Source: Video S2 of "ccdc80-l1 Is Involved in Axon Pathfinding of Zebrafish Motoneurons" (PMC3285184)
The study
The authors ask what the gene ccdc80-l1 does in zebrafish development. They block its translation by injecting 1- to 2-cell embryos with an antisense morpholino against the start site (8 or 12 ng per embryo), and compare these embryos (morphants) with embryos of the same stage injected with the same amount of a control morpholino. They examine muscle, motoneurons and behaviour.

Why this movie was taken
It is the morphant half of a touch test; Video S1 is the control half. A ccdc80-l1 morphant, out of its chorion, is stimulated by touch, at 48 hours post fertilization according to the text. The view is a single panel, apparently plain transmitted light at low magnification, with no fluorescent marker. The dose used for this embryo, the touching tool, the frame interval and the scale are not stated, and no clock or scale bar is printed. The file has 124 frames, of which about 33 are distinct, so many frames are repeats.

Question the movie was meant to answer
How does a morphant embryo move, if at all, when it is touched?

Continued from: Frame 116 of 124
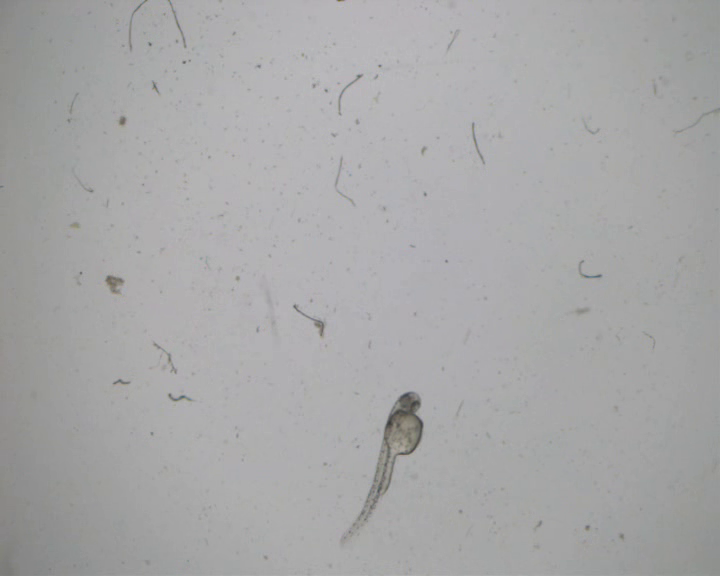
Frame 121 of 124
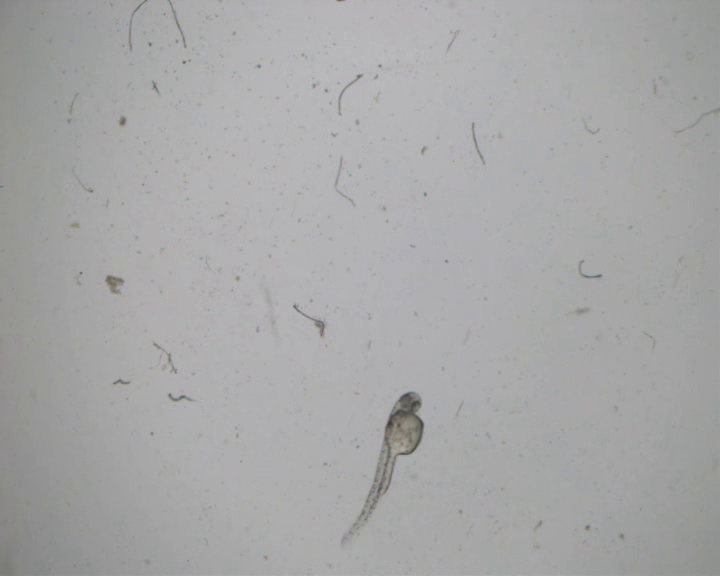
The morphant stays at rest: its head, yolk, trunk and tail keep the same outline, and no new stroke begins. The head and yolk drift by only about a fiftieth of a yolk diameter against fixed debris, which is more like passive settling than contraction and suggests that this is a newly captured image rather than a repeat. With no probe in view, the spinal swimming circuit has probably stayed silent since the bout ended, so the touch seems to have triggered one self-limited episode rather than continuing or spontaneous swimming. The length of the rest is uncertain without a clock, and stopping is normal for escape swimming at this age, so it is not in itself a sign of fatigue.

The tail keeps its mild dorsal curve, which fits a small lasting axis curvature but leaves the stronger bend before touch unexplained. For this one embryo, the path from touch to muscle contraction was therefore probably open, and it supported a bout of repeated bends with winding travel. Whether the response started late, or was weaker or less well directed than normal, depends on the control and on timing.

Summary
Touch excites sensory neurons in the skin, Rohon-Beard cells in the trunk and tail. Spinal and hindbrain circuits relay the signal to motoneurons, which make the myotomes contract. None of these cells is visible here; their activity is inferred from movement.

The morphant rested on its side while the probe approached (frames 1-9) and then lay in the water on or over its posterior trunk (frames 14-26), though firm contact was never proved. By frame 31 it had swung around almost on the spot, its yolk moving toward the probe's side. By frame 36 the probe was gone but movement continued, so the nervous system was probably sustaining a bout. Through frame 99 the body repeatedly bent, rolled, turned and travelled. Crossing trunk tracks (frame 56) suggest left-right alternation, and a deep hook followed by thrust (frames 86-91) shows forceful bending. The bout had ended by frame 104, and the embryo stayed still through frame 121. Repeated frames and the missing clock prevent timing in seconds.

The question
The morphant does move: it responds with a self-limited bout of repeated bends, turns and displacement, but it does not flee in one direction. Frames 31-36 show the response starting and outlasting the probe, frames 45-99 show winding movement, and frames 104-121 show rest.

The control half (Video S1) makes the contrast clear for one embryo each. The control turned and then darted head first about eight to nine yolk diameters between two successive distinct images, reaching the edge of the view, where its tail came to rest. The morphant's largest such step was about two yolk diameters. The control was already moving one distinct image after the probe reached its tail in the water; the morphant stayed still through three. This hints at slower travel and a later or less sensitive response, but contact strength, frame interval and touch site may differ. Stroke alternation is only suggested. The movie does not identify a defect in neurons, synapses or muscle, or show that ccdc80-l1 loss caused the difference.

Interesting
1. The embryo ends only about two yolk diameters from its start, although the sampled yolk steps, which include swings of the turning body, add up to about eighteen. Its early steps took it toward the probe's side, away from it, then back past the touch site. In other work, stimulation from behind usually evokes a small change of direction and forward swimming [PMC4904276]. Uneven left-right drive, rolling or body shape could explain the winding. I am confident of the path, but not of its cause. High-speed tracking of many morphants and controls, with paired left-right motor nerve recordings, would test it.

2. The tail bends dorsally by about 40 degrees before the bout and about 20 degrees after it, while the control's tail is nearly straight. A mild lasting axis defect is likely, with posture or viewing angle adding to the first bend. Imaging anaesthetised morphants in strict side view, with notochord and muscle staining, would separate these.

3. The eyes are paler than the control's, which could mean slightly delayed development or morpholino toxicity, although focus and lighting may contribute. The yolk is not clearly enlarged: its width is a little under a quarter of body length in both embryos. Confidence is low at this resolution. Stage-matched controls, mRNA rescue and a genetic mutant would test it.

